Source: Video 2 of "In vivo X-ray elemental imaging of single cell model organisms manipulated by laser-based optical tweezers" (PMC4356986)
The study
The authors combine laser-based optical tweezers with synchrotron X-ray fluorescence imaging, aiming to measure elements in single living microalgae in water without fixing or mounting them.

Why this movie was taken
To illustrate two optical manipulation regimes, called trapping and levitation, with title cards between clips. Listed examples: (1) trapping, a 3.5 µm silica microsphere, translation in Y and Z; (2) trapping, two Chlamydomonas reinhardtii cells (10 µm), with the hologram on the spatial light modulator rotated; (3) levitation, a Scrippsiella trochoidea cell (35 µm wide), translation in Y; (4) levitation, S. trochoidea, laser power raised and lowered. Y is the horizontal and Z the vertical scanning direction. The infrared laser is 1070 nm. Visible-light images; no fluorescent marker or metal treatment is stated. In the paper's setup, algae sit in a 100 µm quartz capillary, which stretches side-view images vertically by about 30%. The camera view for each clip, frame interval and scale bar are not stated.

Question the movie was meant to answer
How do the bead and cells behave when the laser position, hologram or laser power is changed?

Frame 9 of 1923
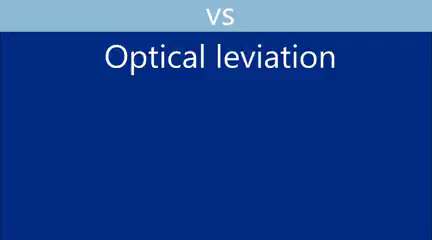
The living parts of this system are two free-swimming microalgae. Chlamydomonas reinhardtii, about 10 µm here, is a green alga with a glycoprotein wall and a cup-shaped chloroplast, and normally pulls itself forward with two beating flagella. Scrippsiella trochoidea, 35 µm wide, is a dinoflagellate armoured with cellulose plates; one flagellum in its girdle groove and another trailing behind make it spin as it swims. Both are denser than water, so without swimming or support they tend to sink.

Light can hold such cells because they refract it more strongly than water. In trapping, a tightly focused beam draws a small body toward its brightest point. In levitation, a gentler upward beam pushes with radiation pressure against the cell's submerged weight, which probably suits the larger dinoflagellate better. Photosynthetic pigments absorb little at 1070 nm, which limits heating and photodamage without excluding them. The silica bead is a passive control: it cannot swim, so its motion reports optical force, drag and gravity alone, whereas a cell may add flagellar thrust.

No cell or bead is in view yet: the frame is a title card reading "vs Optical leviation" (levitation), so it says nothing about their viability, motility or confinement.

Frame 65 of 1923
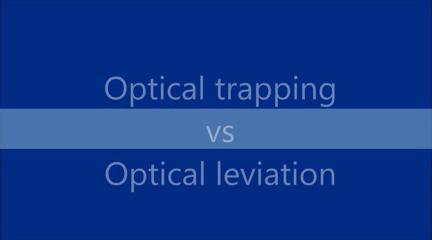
Neither alga nor the bead has appeared yet: the title card now reads in full, "Optical trapping vs Optical leviation" (levitation), and is fading out, so this interval carries no evidence about how the cells respond to the laser.

The paired title does set the comparison to carry into the clips. A trapped cell should be held from all sides, so it ought to follow the focus wherever it moves, and a swimming cell would have to out-pull the trap to leave. A levitated cell is held along the beam only by a balance between light pressure and its submerged weight, so its height should depend on laser power, and it would probably sink if power fell. Flagellar beating could disturb either state, which is why any motion that does not follow the laser will be worth watching for.

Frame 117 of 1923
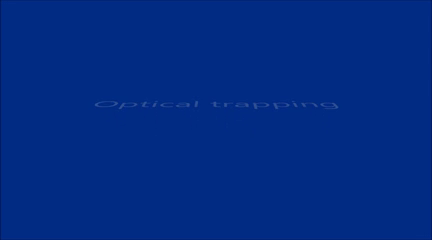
No cell or bead has come into view: a section card, "Optical trapping", appears and fades, so this interval adds no evidence about how the algae behave in the laser. It does tell us which regime comes first, with the passive silica bead and then the Chlamydomonas pair as its listed examples.

For the Chlamydomonas cells, the useful question is how strong the trap is compared with their swimming. In other work, a swimming Chlamydomonas generates thrust of roughly tens of piconewtons, so a trap has to supply at least that much to hold an active cell. A cell that stays put could therefore be beating but overpowered, or it could have shed or stopped its flagella, as this alga does under stress. Confinement alone would not separate these; wobbling or visible flagella would help.

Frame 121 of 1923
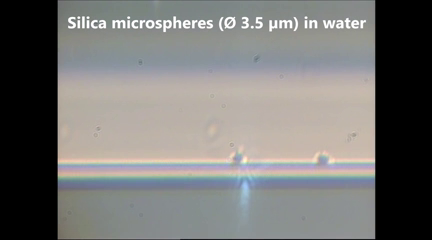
The passive control comes first: silica beads sit on what is probably the capillary's lower wall, seen from the side, with no algae identifiable. Silica is about twice as dense as water, so a 3.5 µm bead has a submerged weight of only about 0.2 pN. That still far outweighs thermal agitation, which would lift it only tens of nanometres, so unsupported beads settle and stay down, as two beads at the wall appear to be doing.

A bright streak, probably scattered laser light, ends just beneath one bead and slightly to its side, suggesting that the beam comes from below and is being brought to this bead. The clip has only just begun, so trapping is not yet shown: a bead resting on the wall looks the same whether held or not. Lift-off while the second bead stays put would show that the laser, rather than flow, is moving it.

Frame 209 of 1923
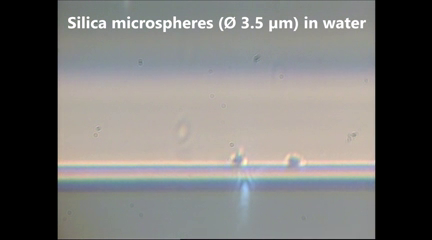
The laser is now holding the silica bead against sideways motion while its surroundings move past, the Y translation of the trapping demonstration. The bead by the light streak keeps its place, while the second wall bead shifts about two bead diameters toward it and then stops. An out-of-focus body, probably another bead, moves the same way by nearly the same amount, but away from the trap. Attraction to the laser or converging warm flow would bring both closer, so the capillary is most likely being moved past a fixed beam. This corrects my earlier test: the second bead need not stay put; what matters is its changing separation from the held bead.

The held bead probably resists drag and wall friction because light refracted through it pulls it back toward the beam axis. By the end, the wall has dropped slightly, perhaps the start of the Z move, and the held bead has gone down with it, still seated on the quartz. So far the trap shows only a sideways hold; it does not yet carry the bead's weight.

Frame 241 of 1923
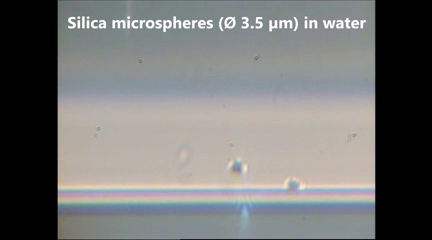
The trap now carries the silica bead's weight as well as holding it sideways: as the capillary wall drops away, the bead separates and hangs in open water roughly one bead diameter above it, though the side view exaggerates height. This is the clear lift-off missing earlier. The bead first sinks part-way with the wall, then stops and rises slightly. It holds its level while the wall pauses and during a further drop, so it has probably settled at an axial balance point near the focus.

The second bead stays on the wall and the out-of-focus body descends with it, so general upward flow is unlikely. The streak drops with the wall too, fitting scatter where the beam crosses the quartz rather than the trap itself.

Height alone does not separate a gradient-force trap from light pressure balancing weight; raising the wall or moving the bead up and down would test this better.

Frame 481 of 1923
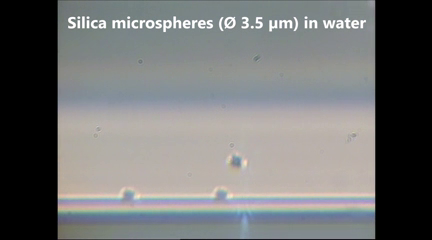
The trap now shows its sideways hold in open water: the silica bead stays put while the capillary slides past it. It first rises about a third of a bead diameter as the wall drops further, then keeps its level. The wall bead and the out-of-focus body move away from the beam side together, by about three bead diameters, then reverse; the wall bead travels roughly fifteen diameters the other way. A second wall bead enters and keeps a constant spacing from the first, confirming that these ride with the capillary.

With no wall contact, the held bead is probably resisting only water drag. If playback is near real time, that drag is about half a piconewton, far below Chlamydomonas thrust, so this hold does not show that an active cell could be kept.

Both wall beads cross the beam's path without lifting off. The upward pull is therefore probably confined near the focus, though they may lie at another depth or stick to the quartz.

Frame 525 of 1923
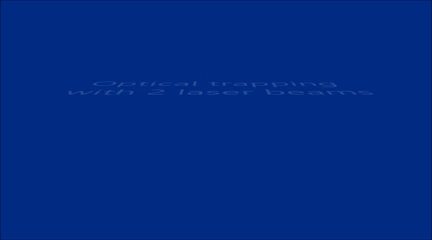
The trap keeps its sideways hold on the silica bead to the end of this clip, while the two wall beads, spacing unchanged, ride about five bead diameters away from it with the capillary. The capillary's drift quickens and then slows to a stop, yet the held bead shows no visible lag or change in height. The optical restoring force therefore keeps pace with changing water drag, although this drag is still probably below a piconewton. The clip ends with the bead still held, so no release and sinking confirms that the laser was carrying its weight.

The next card, "Optical trapping with 2 laser beams", presumably introduces the Chlamydomonas pair; no alga is visible yet. One beam per cell would make the cells circle each other when the hologram turns. Cells following that pattern would show optical steering, whereas independent jerks or departures could point to flagellar thrust. A cell that merely follows could be quiescent or overpowered.

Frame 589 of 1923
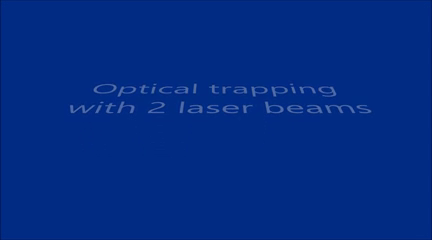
No Chlamydomonas cell is in view yet: the two-beam title card stays up and then begins to fade, so this interval says nothing about the cells' motility or confinement.

The bead clip does help set expectations. A 10 µm Chlamydomonas cell is only about 5% denser than water, so its submerged weight should be roughly 0.2 to 0.3 pN, close to the bead's despite its much larger volume. Supporting that weight should therefore be the easy part, and flagellar thrust, if present, the harder test. The cell also bends light less strongly than silica, and two beams made from one laser by the hologram would share its power, so each cell would probably be held with less force than the full beam could give. Two cells that stay put may therefore be swimming weakly or not at all.

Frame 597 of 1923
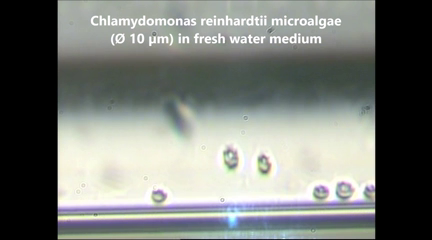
Two Chlamydomonas cells now hang side by side in open water, about two cell diameters above several others resting on the capillary's lower wall, as expected if each sits in its own trap. The bright scatter where the beam crosses the quartz lies beneath one suspended cell, with only faint scatter near the other. Unsupported cells of this size should sink roughly 2 to 3 µm per second, so staying up for several seconds would show support. In a single frame, swimming could also explain their height.

The suspended cells look taller than wide, whereas those on the wall look nearly round. The capillary stretches both, so the difference probably reflects orientation: slightly oval cells tend to align their long axis with a trapping beam, while settled ones lie on their sides. Flagella are not resolved, and the settled cells may be weak swimmers or merely resting.

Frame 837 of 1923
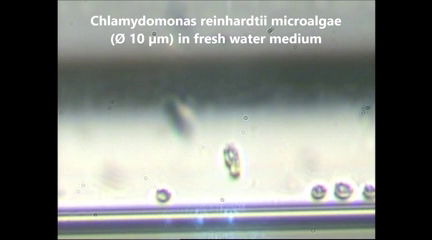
The second Chlamydomonas cell is carried around its neighbour, as expected when the hologram is rotated. It starts on one side, overlaps the other cell, emerges on the opposite side, then overlaps again, about three-quarters of a circuit. The out-of-focus body stays still, so the traps rather than the capillary are moving. I expected both cells to circle, but one stays put: it probably sits in an unmoved central beam, while the hologram steers a second focus.

The orbiting cell passes level with its partner at the first overlap but lower at the second, so its circle is probably horizontal and viewed slightly obliquely, or slightly tilted. Staying aloft without visible jerks argues for optical support over independent swimming, though weak flagellar beating remains possible.

The settled cells creep slightly inward from both sides, most in the nearest one. Weak laser-driven convection could do this and might help lift the cells; slow cell movement is an alternative.

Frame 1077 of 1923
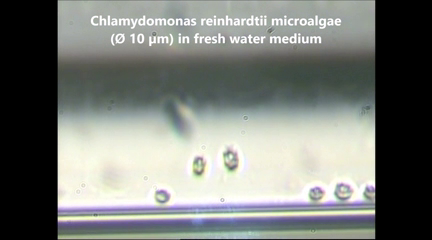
The steered trap first carries the smaller Chlamydomonas cell on from the lower overlap to the side where it began, completing a full circle around its stationary partner. The cell then rests there, and the scatter on the quartz is strongest beneath the stationary cell. After this pause it sets off the opposite way round: it passes below the partner again and reaches the far side. Both low crossings show the cell with a similarly bright, altered focus, so it has retraced the same half of a tilted horizontal circle, probably because the hologram's rotation was reversed. A self-propelled turn is less likely, since the cell returns to the same spot, waits, and keeps almost equal separation at the two sides.

Three scatter spots briefly appear on the quartz, roughly beneath each cell and at a mirror position. This fits an undeflected central beam plus a steered beam and its weaker mirror image, supporting the fixed-centre explanation.

Both cells stay upright and aloft without visible jerks, so any flagellar thrust is weak or overpowered. The settled cells barely move, and their inward creep is no longer consistent on both sides, weakening the case for convection.

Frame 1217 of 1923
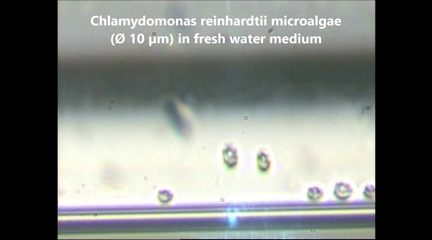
The steered trap carries the smaller Chlamydomonas cell round the other half of its path. The cell leaves the far side, rises level with its stationary partner as they overlap, then emerges opposite and settles slightly lower again, back at its starting place. With the preceding low crossing, this makes a second complete circuit, in the reverse direction to the first. Sideways motion is fastest near the overlap and slows to a pause at the end, at nearly the same separation as before. This is what a tilted circle seen from the side predicts, and the exact reversal favours the hologram over flagellar thrust as the driver.

Both cells stay aloft and upright even where they overlap, with no visible jerks or sticking; they probably lie at different depths there. Scatter on the quartz strengthens beneath the stationary cell, perhaps because light is shared unevenly between beams.

The nearest settled cells on both sides creep inward again by a small fraction of a cell diameter, so weak convection remains possible, as does slow crawling by the cells.

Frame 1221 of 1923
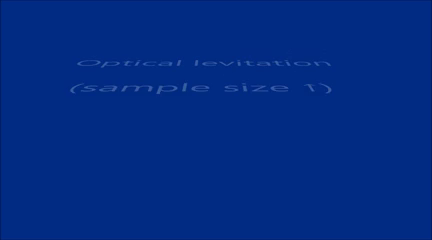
The trapping evidence ends with both Chlamydomonas cells still aloft, so we do not see them sink or swim away on release, and their motility remains untested. A card reading "Optical levitation", with what looks like "sample size ↑", replaces them; no Scrippsiella cell is visible yet. The arrow presumably means larger cells, not more of them.

Size matters because submerged weight grows with volume. At 35 µm wide, a roughly spherical Scrippsiella only about 5% denser than its medium would weigh around 10 pN, some forty times a Chlamydomonas cell, and would sink about 30 µm per second if unsupported. It could therefore cross the 100 µm capillary within several seconds, which makes the coming power change a clear test. Swimming is the harder challenge: at a few hundred micrometres per second, typical of dinoflagellates, thrust would be near 100 pN. A cell that levitates calmly is probably swimming weakly or not at all.

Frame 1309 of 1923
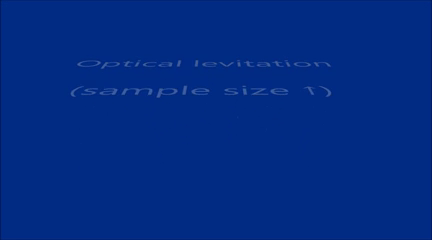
No Scrippsiella cell is in view yet: the card now reads clearly "Optical levitation (sample size ↑)" and then begins to fade, so this interval adds no evidence about the cell's motility or support. The full wording confirms the arrow I was unsure of, and levitation is presented as the regime for larger samples.

The cell's form will matter when it appears. Swimming Scrippsiella cells are known to have a conical upper half, a rounded lower half and a girdle groove between them, whereas this species can also form rounded, non-swimming cysts, often with calcareous spines. A calm cell with a smooth or spiny round outline could therefore be encysted rather than overpowered by the laser. A calcified cyst would also be denser than I assumed, needing more light to lift it and sinking faster when power falls.

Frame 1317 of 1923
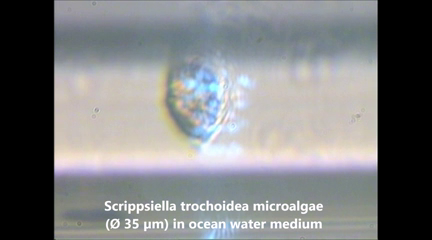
A single Scrippsiella cell now sits in the water above the capillary's lower wall, with a gap of about 10 µm, or roughly a third of its width. Laser light scatters from the wall just beneath it, within it and along one side, so the beam probably enters from below and the cell's plates and dense contents redirect part of it. That fits light pressure balancing weight, but one frame cannot exclude sinking, swimming or contact with another part of the curved capillary wall.

The cell tapers to a blunt point below and shows no obvious spines. This favours the armoured vegetative form, perhaps with its conical half downward, over the calcareous cyst I raised, although neither girdle nor flagella are resolved. It looks about 1.5 times taller than wide, but only about 1.2 after allowing for the capillary's stretch. Keeping its height and orientation while the surroundings move sideways would support levitation.

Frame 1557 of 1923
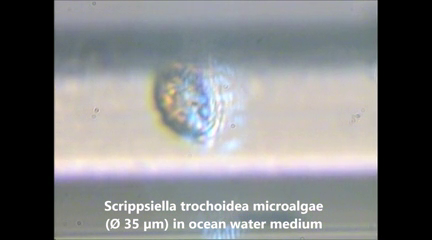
The Scrippsiella cell stays levitated while the capillary slides past, so the beam holds it sideways as well as up, though loosely. Marks on the quartz travel several cell widths one way, then reverse. The cell follows by only about a third of its width, and each time the marks pause it drifts back close to where it began. When they reverse it shifts the other way, by about half its width in all, ending further off the beam's axis than at the start. Displacement while the water moves and return when it stops are what drag on a soft optical spring predicts, and a swimming cell has no reason to keep this timing. If playback is near real time, the drag is over 10 pN, far more than the bead resisted, because the cell is much wider.

The cell keeps its height roughly constant even as the wall drops slightly, so it is not resting there. It does not keep its orientation, as I had asked of it: the downward point swings to one side and the outline becomes rounder. Drag and off-centre light probably tilt or turn it, but slow flagellar rotation remains possible. There is no swimming escape, so thrust is weak or absent.

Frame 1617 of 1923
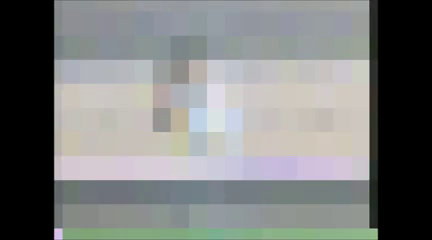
The Scrippsiella cell repeats the soft-spring response behind its levitation. While the capillary keeps sliding the same way, drag holds the cell off the beam's axis. When marks on the quartz stop, it moves back toward the axis by roughly a quarter of its width, and when they resume it is pushed off again to the same distance. A swimming cell would have no reason to time its moves to the capillary, so this favours a balance between light and drag.

The cell holds its height. Its outline follows its position: it becomes narrower and more tapered below as it nears the axis, then broad and blunt on its trailing side again once pushed off. This reversible change points to tilting by drag and off-centre light rather than steady flagellar rotation, which would not turn back with the flow, though weak beating cannot be excluded.

The final pixelation is an editing transition, not cell breakdown. The cell is last seen intact and aloft, so this clip shows no release and its viability is untested.

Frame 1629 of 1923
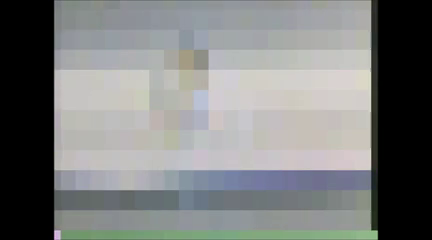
The Scrippsiella cell's response cannot be read here, because the editing transition still breaks the image into coarse blocks. Darker blocks remain above the capillary wall, so a cell is probably still suspended. The blocks are becoming finer, and the bright ones beside the cell fade, perhaps because the next clip is replacing the last. Neither change can be taken as real movement or as a change in laser power.

If the power clip comes next, it should test levitation directly. At this size, water drag stops a cell's motion within about a tenth of a millisecond, so its vertical speed at any moment reflects the imbalance between light pressure, weight and any flagellar thrust. Lower power should make it sink, at most at its unsupported sinking speed. If the beam spreads with height, the cell should settle at a new level after a modest change. Vertical moves unrelated to power would suggest swimming or flow.

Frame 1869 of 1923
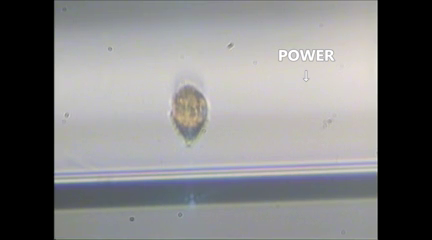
The Scrippsiella cell now rises and sinks with laser power, as levitation predicts. Correcting for the capillary's stretch, it first sinks about 20 µm under a down arrow, then climbs about 30 µm as the arrow turns up. This climb comes in two stages: it slows almost to a halt while the scatter in the quartz is moderate, then speeds up as the scatter brightens. It next drops nearly 20 µm as the scatter dims, regains all of that height, and finally sinks nearly 40 µm under a down arrow to its lowest level here, still clear of the wall. The wall stays still, so the cell itself moves.

Light pressure probably exceeds the cell's submerged weight on the way up and falls below it on the way down. At near-real-time playback the fastest sinking approaches 30 µm per second, close to my rough unsupported estimate. A denser cell would fall faster unaided (a related Scrippsiella reaches 1.11 g/cm³ in growth medium, PMC8596432), and some scatter remains, so partial support is still possible. The near-halt suggests a balance height at intermediate power, but no lasting rest is shown.

The cell stays centred, blunt tip downward. Sideways displacement tilted the cell in the earlier clip, so this steadiness fits drag and off-axis light as the cause there. Repeated moves in step with power argue against swimming, although weak beating could go unseen.

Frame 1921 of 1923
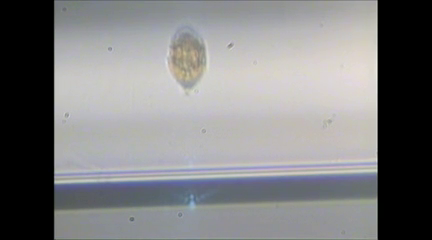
Raising the power again makes light pressure exceed the Scrippsiella cell's submerged weight, and the cell climbs nearly 40 µm after correcting for stretch, undoing the whole of its preceding fall. It begins to rise just before the power arrow flips up, so the arrow is probably a caption added by hand; the scatter in the quartz is the closer guide to power. The cell starts slowly, speeds up while the scatter brightens, then slows although that scatter stays strong. At near-real-time playback it peaks at roughly 35 µm per second, needing a net upward force of roughly 10 pN, comparable to its estimated weight.

The slowing probably means it is nearing a new balance height where the beam has spread, though drag from the upper wall could contribute. It is still rising at the end, so a stable resting height remains unshown.

The tapered end stays downward. If that is the conical half, which normally leads in swimming, the cell is rising backwards, favouring light over flagella. It ends intact and aloft, its viability untested.

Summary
Light supports bodies denser than water in two ways: a focused trap pulls them toward its focus, whereas levitation balances upward light pressure against submerged weight. At frames 121–525, the silica bead, a passive control, leaves the capillary wall and stays put while the capillary and untrapped beads slide past. At frames 597–1217, two Chlamydomonas cells hang above settled ones. One stays still while the other is carried round it in a full circle, pauses at its starting place, and is then carried round a second full circle in the reverse direction, probably by a steered second focus.

At frames 1317–1617, a Scrippsiella cell keeps its height as the capillary slides. Water drag pushes it off the beam axis and tilts it, and it drifts back whenever the capillary pauses. From about frame 1641 to 1921, a levitated cell sinks and rises with laser power three times, the last fall and climb each nearly 40 µm. The held cells make no visible escapes, so flagellar thrust is weak, absent or overpowered. Flagella are not resolved, and viability is untested.

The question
The movie answers clearly in kind, but only partly in measurement. The trapped bead keeps its place relative to the beam as the capillary moves down and sideways (frames 209–525). The hologram steers one Chlamydomonas cell around a stationary partner, once each way (frames 597–1217). The levitated Scrippsiella cell is held more loosely sideways, lagging by up to about a third of its width and returning as drag stops (frames 1317–1617), and its height follows power down and up (frames 1641–1921). In the translation clips the capillary most likely moves past a fixed beam. Power values, a scale and confirmed timing are missing, no body is released, and apart from one near-halt at intermediate scatter (frames 1713–1729) no balance height is shown, so forces remain estimates.

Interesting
1. Chlamydomonas cells look upright when trapped but nearly round on the wall (frames 597–1217). Light probably aligns their long axis; I am moderately sure, since the capillary's stretch affects both groups. Releasing cells and filming them from two directions would test this.

2. Chlamydomonas cells on the wall do not swim, and the nearest ones creep inward slightly (frames 597–837 and 1077–1217). They may have lost or stopped their flagella under stress, with the creep coming from weak convection or flagellar gliding. I am unsure. High-speed flagellar imaging, laser-off controls and inert beads as flow tracers would separate these.

3. The Scrippsiella cell keeps its tapered end down while power changes (frames 1641–1921), but tilts when pushed off-axis and straightens as it returns (frames 1473–1605). Shape or uneven density may stabilise it in a centred beam. I am moderately sure of the pattern, less of the cause, and the clips may show different individuals. Comparing live, deflagellated and killed cells, with the beam on and off, would test optical, gravitational and flagellar causes.

